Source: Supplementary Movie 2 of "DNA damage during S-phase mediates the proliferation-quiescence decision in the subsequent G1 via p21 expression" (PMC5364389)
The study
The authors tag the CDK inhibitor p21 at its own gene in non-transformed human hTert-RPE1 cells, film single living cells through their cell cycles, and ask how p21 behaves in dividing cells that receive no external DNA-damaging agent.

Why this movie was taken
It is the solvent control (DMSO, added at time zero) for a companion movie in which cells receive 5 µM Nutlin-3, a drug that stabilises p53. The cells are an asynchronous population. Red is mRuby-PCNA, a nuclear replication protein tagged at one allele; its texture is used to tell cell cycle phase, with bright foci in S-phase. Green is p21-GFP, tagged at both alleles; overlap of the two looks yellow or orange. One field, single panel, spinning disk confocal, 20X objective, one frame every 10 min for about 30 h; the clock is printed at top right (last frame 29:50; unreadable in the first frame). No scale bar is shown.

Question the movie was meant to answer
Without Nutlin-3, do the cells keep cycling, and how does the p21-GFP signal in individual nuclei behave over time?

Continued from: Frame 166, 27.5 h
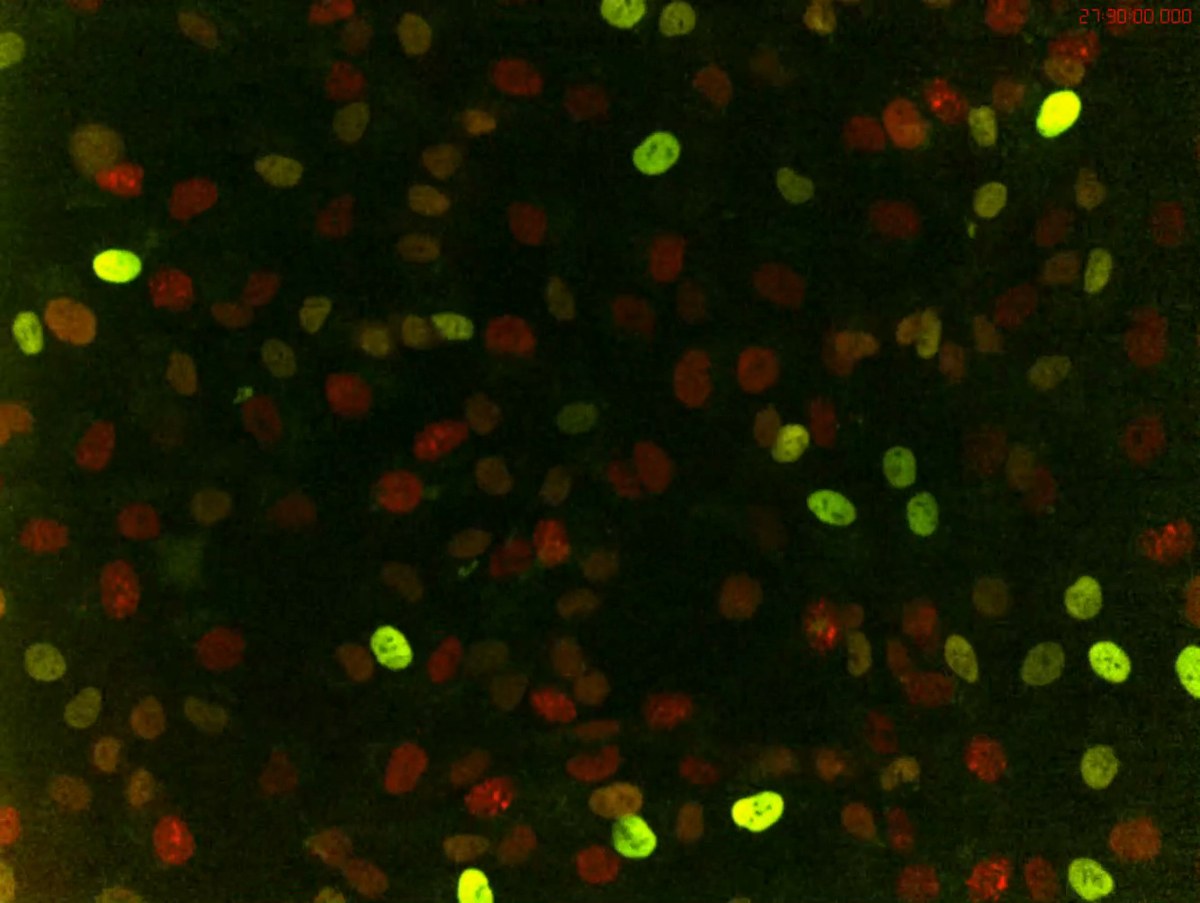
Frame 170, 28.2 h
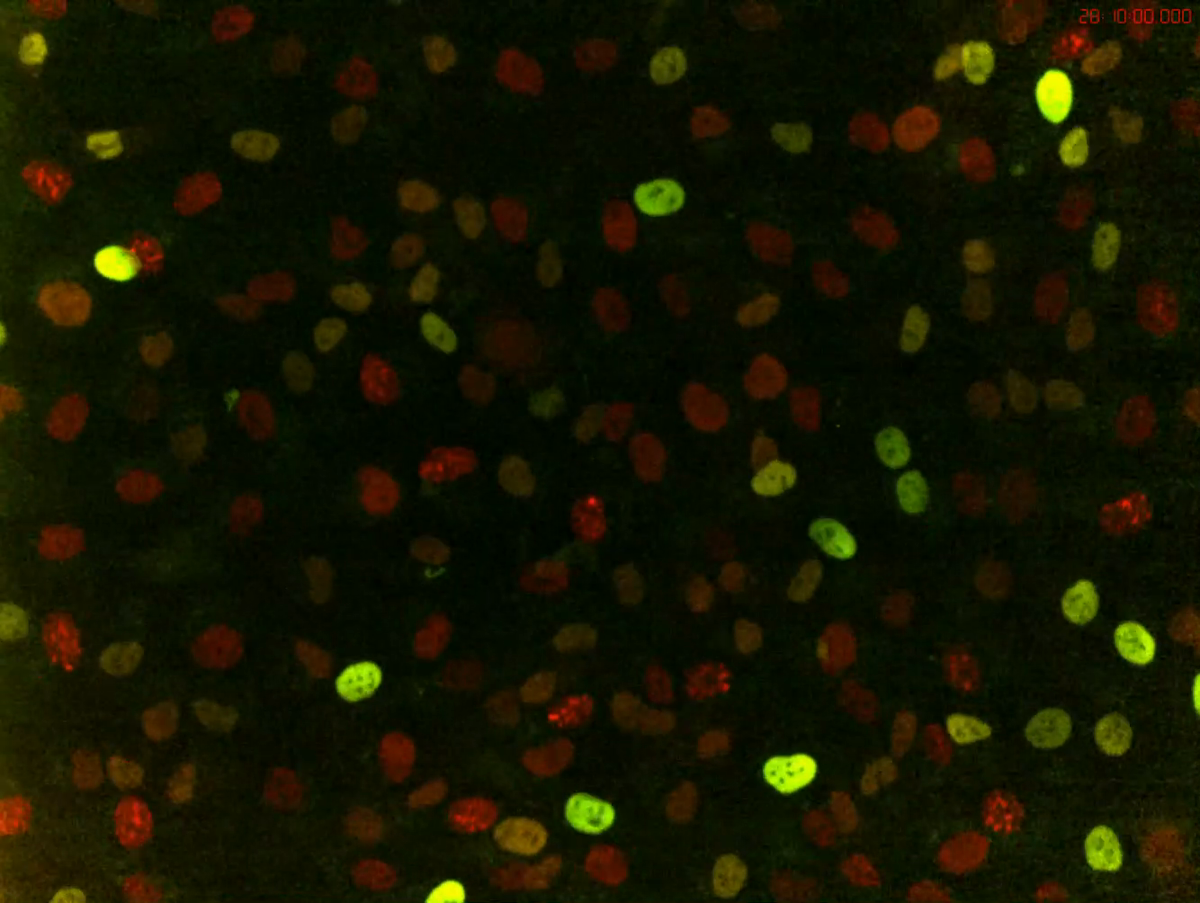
The large, faintly p21-positive cell at upper left completes mitosis, so a cell can pass from high p21 in G1 through S-phase and G2 to division in DMSO, about eleven hours after its p21 was destroyed. It had lost its nuclear envelope by 27.3 h, and by 27.8–28.0 h two compact nuclei replace it, then move apart. Both are richer in p21 relative to PCNA than their mother was in G2, so early G1 synthesis probably adds to inherited p21. Near the centre, a p21-low cell becomes broad and diffuse at 28.2 h, as does one at lower right; both have probably just broken down their envelopes.

In p21-low cells, replication sites disperse at lower right by 27.8 h and near the bottom by 28.2 h, the latter confirming its approach to late S-phase. Two neighbours near the bottom develop sharper, brighter PCNA foci, probably progressing through S-phase. At left, another replicates against one of the brightest nuclei without gaining p21.

The brightest cells and the apposed sisters stay p21-positive, without foci or division.

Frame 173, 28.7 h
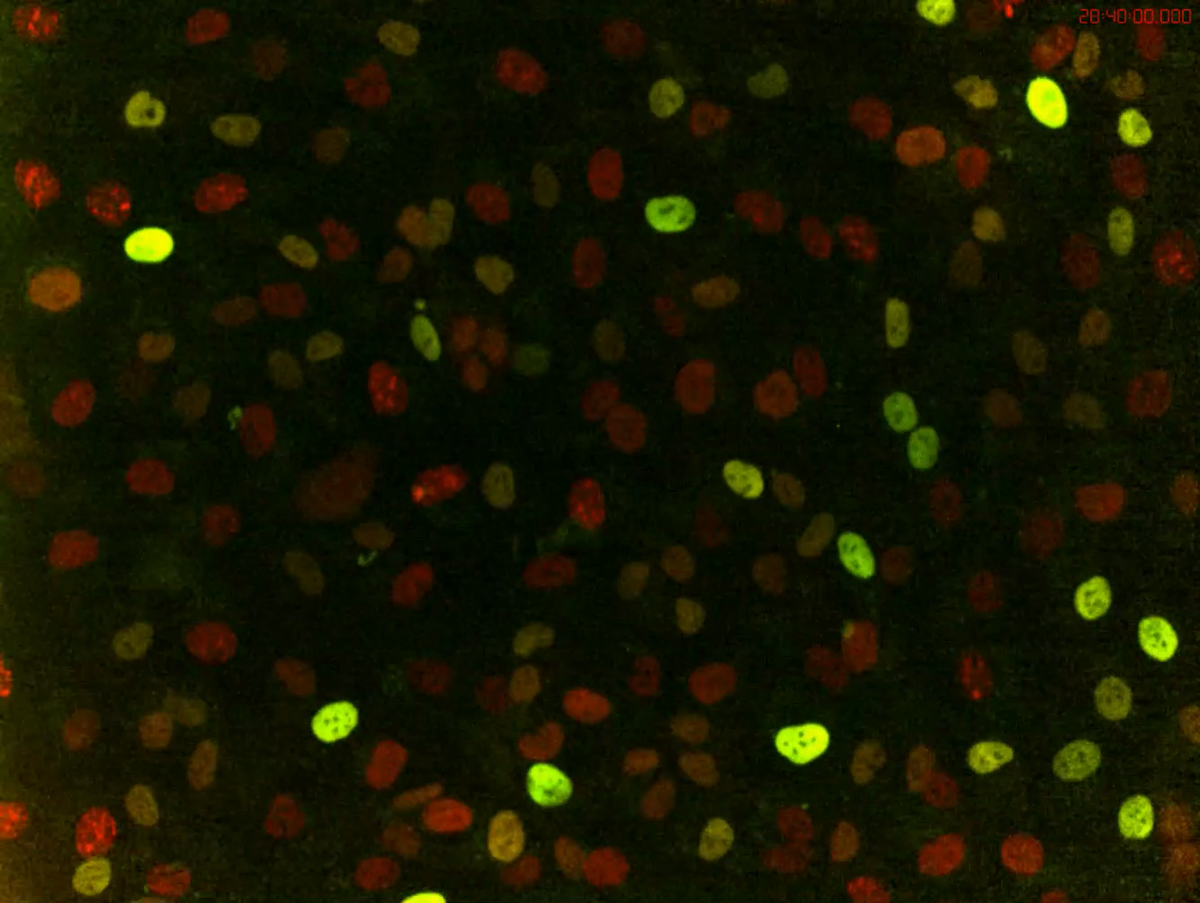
Several p21-low cells finish S-phase almost together while others divide, so proliferation shows no sign of slowing more than 28 h into DMSO. Near the bottom, the two neighbouring nuclei with bright PCNA foci are nearly smooth by 28.7 h, so they were closer to the end of replication than I judged. Two at right also lose their foci, by 28.3 and 28.5 h, and one near the centre retains only faint spots. Their clamps are unloading as they probably enter G2, and none has visibly gained p21.

The diffuse cell near the centre becomes compact and elongated at 28.3 h, then leaves two p21-low nuclei by 28.5 h, confirming mitosis. The one at lower right separates into two bodies by 28.7 h. Another smooth-PCNA cell, left of centre, turns broad and diffuse at 28.7 h, indicating envelope breakdown.

The brightest cells and apposed sisters stay p21-positive without foci or division. The brightest cell at left simply moves away from its replicating neighbour, which keeps its foci and low p21.

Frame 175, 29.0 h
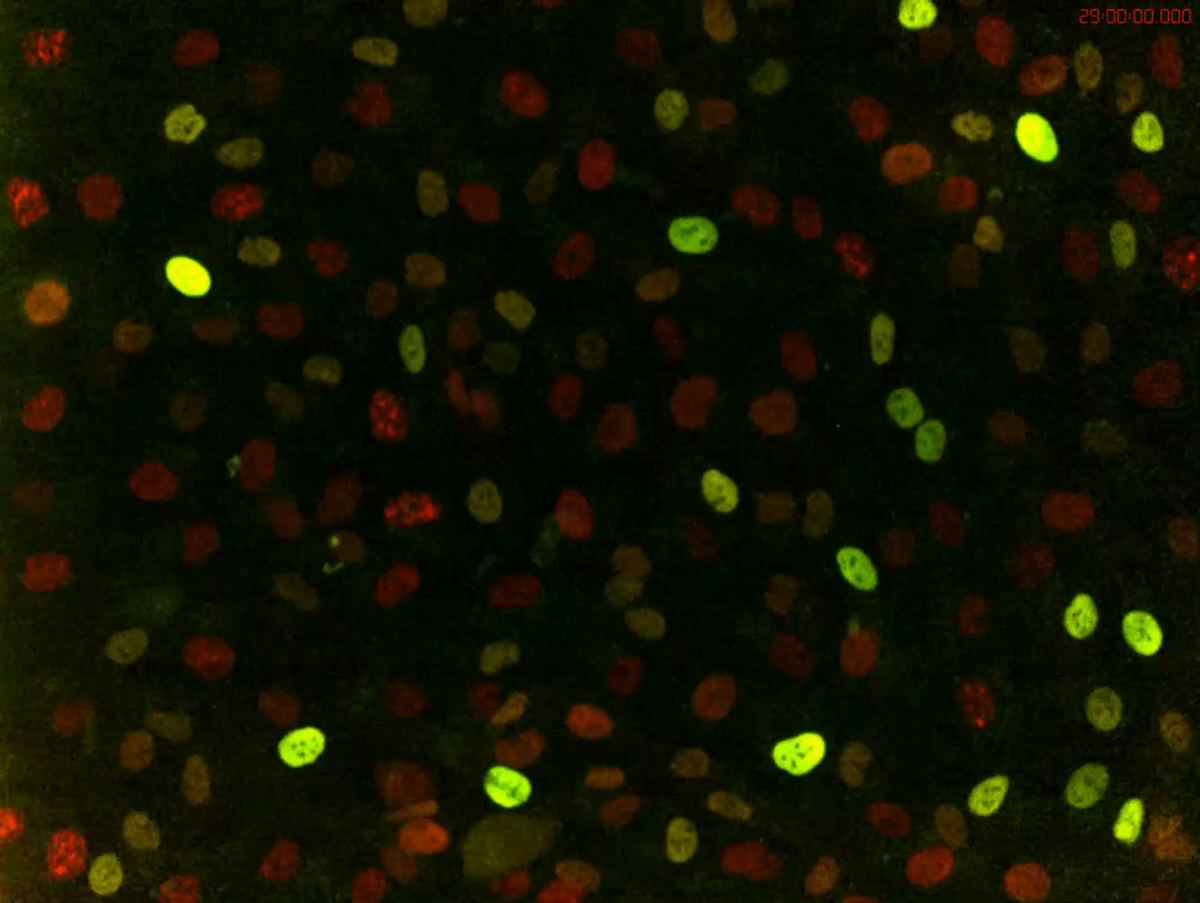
A moderately p21-positive cell enters mitosis near the bottom, beside one of the brightest cells, so p21 at this level still does not hold G2 cells back. Its nucleus is compact and smooth in PCNA at 28.8 h, but by 29.0 h both reporters fill a broad, dim cell body. Envelope breakdown therefore takes no more than about one frame interval, and the dimming reflects dilution rather than p21 destruction. A p21-low cell to its left also turns broad and diffuse by 29.0 h, probably in the same transition. The mitotic cell left of centre becomes smaller and more compact but has not clearly separated into daughters.

Replication ends in a p21-low nucleus near the brightest cell at left: its PCNA foci fade by 28.8 h and are gone by 29.0 h, consistent with G2 entry. The one near the centre also loses its last spots. Two nuclei left of centre still replicate, with numerous foci and low p21.

The brightest cells and apposed sisters stay p21-positive without foci or division.

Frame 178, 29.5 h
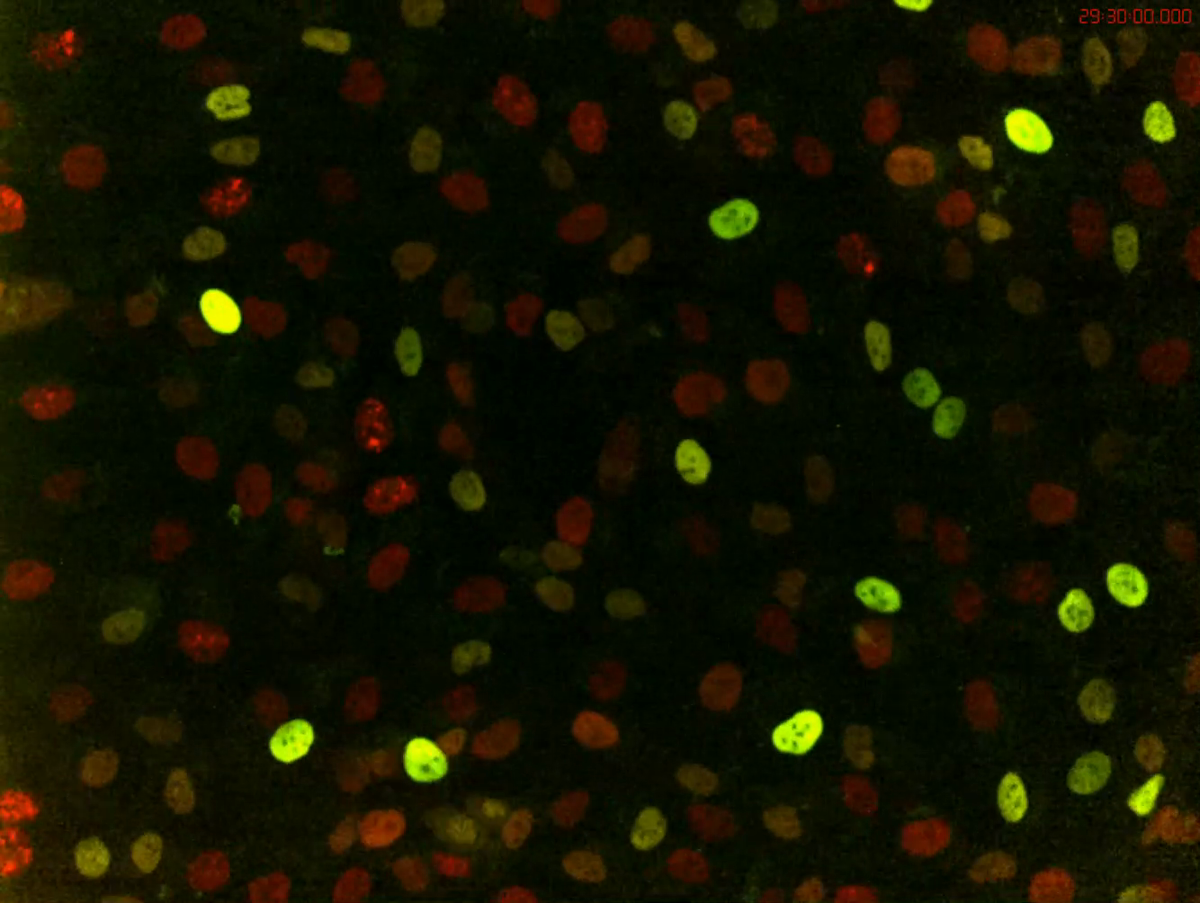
The moderately p21-positive cell near the bottom moves through mitosis, adding to the evidence that p21 at this level does not hold a cell in G2. Its diffuse reporter contracts into a smaller body by 29.3 h, and at 29.5 h small, brighter bodies appear there, probably daughters starting to re-import p21. At the left edge, another moderately p21-positive cell keeps a compact nucleus until 29.2 h, then spreads both reporters through the cell by 29.3 h, showing envelope breakdown. A p21-low cell near the centre does the same by 29.3 h and is dim and elongated at 29.5 h. The mitotic cell left of centre now clearly leaves two separating p21-low nuclei.

A p21-low nucleus at lower right loses its PCNA foci by 29.2 h, consistent with G2 entry, while one at upper right narrows to a single dominant bright spot, a late-S pattern.

The brightest cells and the apposed sisters remain p21-positive without foci or division.

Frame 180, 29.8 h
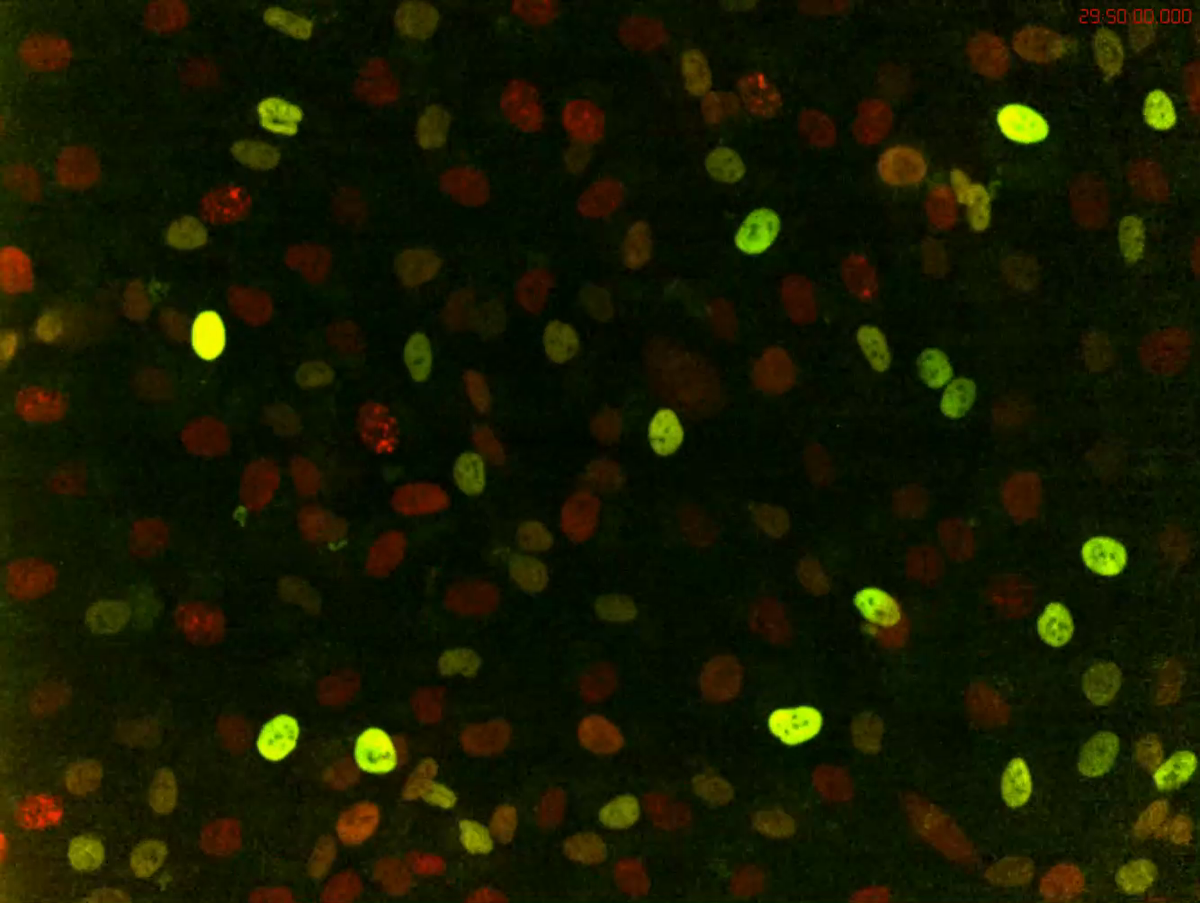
DMSO-treated cells are still dividing at the end of the movie, and moderate p21 again passes through mitosis. The p21-positive cell near the bottom leaves two compact p21-positive nuclei by 29.7 h, about 40 minutes after envelope breakdown was seen, and they separate by 29.8 h. At the left edge, the other p21-positive mitotic cell gives way to two small nuclei, probably daughters re-importing p21. The p21-low cell near the centre also leaves two p21-low nuclei. Two more p21-low cells become diffuse, one at lower right by 29.7 h and one above the centre by 29.8 h, so mitotic entry continues.

Left of centre, one replicating nucleus loses its PCNA foci by 29.7 h, consistent with G2 entry, while its neighbour keeps large, bright late-S foci. Neither gains p21. By contrast, the once-bright cell that ended S-phase at 26.7 h now holds modest p21 again with smooth PCNA, so p21 returns in G2.

The brightest cells and the sisters, touching again, remain p21-positive without foci or division. Without Nutlin-3, most cells therefore cycle, dropping p21 for S-phase, while a minority sustain high p21, probably in prolonged G1 or G0 that some cells leave. The cause of that p21 is not visible here.

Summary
P21 restrains cyclin-CDK, so its level helps decide whether a cell enters S-phase. In other work, p53 drives its synthesis, and CRL4-Cdt2 (PMC8871960) and SCF-Skp2 destroy it as replication begins. In DMSO, RPE1 cells already differ at 0 h: most are p21-low and a minority p21-positive. Cells keep cycling to 29.8 h, forming PCNA foci, losing them as they enter probable G2, breaking down their envelopes and dividing.

p21 follows this cycle in single nuclei. Several p21-positive nuclei lose it within about 10–60 min while their PCNA remains (12.3, 16.8, 20.0, 22.2, 23.8 and 25.8 h). Four such cells followed onward (loss at 3.5, 12.8, 16.8 and 20.0 h) stay p21-empty, show late-S foci and become smooth 6–7 h after the loss. In three of them p21 was seen returning modestly in G2, and two were followed into mitosis (22.2 and 27.3 h). Other p21-positive mothers also divide (by 1.3, 6.3, 14.8, 18.7, 20.2, 26.5 and 29.7 h), and their daughters recover nuclear p21 within tens of minutes. The brightest remaining cells show neither foci nor mitosis, consistent with prolonged G1 or G0.

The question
The movie answers that the cells keep cycling clearly: foci resolve and daughters appear throughout. The rise in nuclei alone is weaker evidence, because cells also migrate in.

It answers how p21 behaves well: p21 is heterogeneous and periodic, present in some G1 cells, destroyed around S-phase entry, absent through S-phase, and remade in G2. Only about 11–14% of segmented objects exceed one fixed p21 level from 6 h on. In the Nutlin-3 companion the same measure is about 80% by 7.7 h. Early S-phase foci are too fine to see here, so S-phase entry is inferred from later foci. The responsible ligase, permanent arrest and the cause of high p21 remain unproven. p21-bright nuclei also look PCNA-bright, so p21-to-PCNA ratios are only a rough guide.

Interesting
High p21 is reversible. One nucleus, bright until 16.5 h, loses p21 by 16.8 h, shows foci near 22–23 h and enters mitosis at 27.3 h; a daughter of the first division stays p21-positive for about 17 h before losing it at 18.5 h. Falling p21 may let CDK2 rise until destruction becomes self-reinforcing. High confidence in the sequence, low in the mechanism. Test with a CDK2 reporter and with Cdt2 or Skp2 depletion.

Two probable sisters, born at 12.0 h to a p21-low mother, gain p21 together from about 13.8 h and stay positive without foci to 29.8 h. They may share inherited damage or p53 activity. Moderate confidence, because they pass through a crowded cluster. Compare sisters with unrelated neighbours, adding a 53BP1 reporter.

A very large p21-positive nucleus divides by 18.7 h, and one daughter then builds p21 to a much higher level by about 27 h. Other work finds that p21 starting in G2 rarely blocks mitosis but can be inherited with damage and rise in daughters (PMC11876327). Moderate confidence. Measure DNA content and damage in the mother, and CDK2 activity in both daughters.

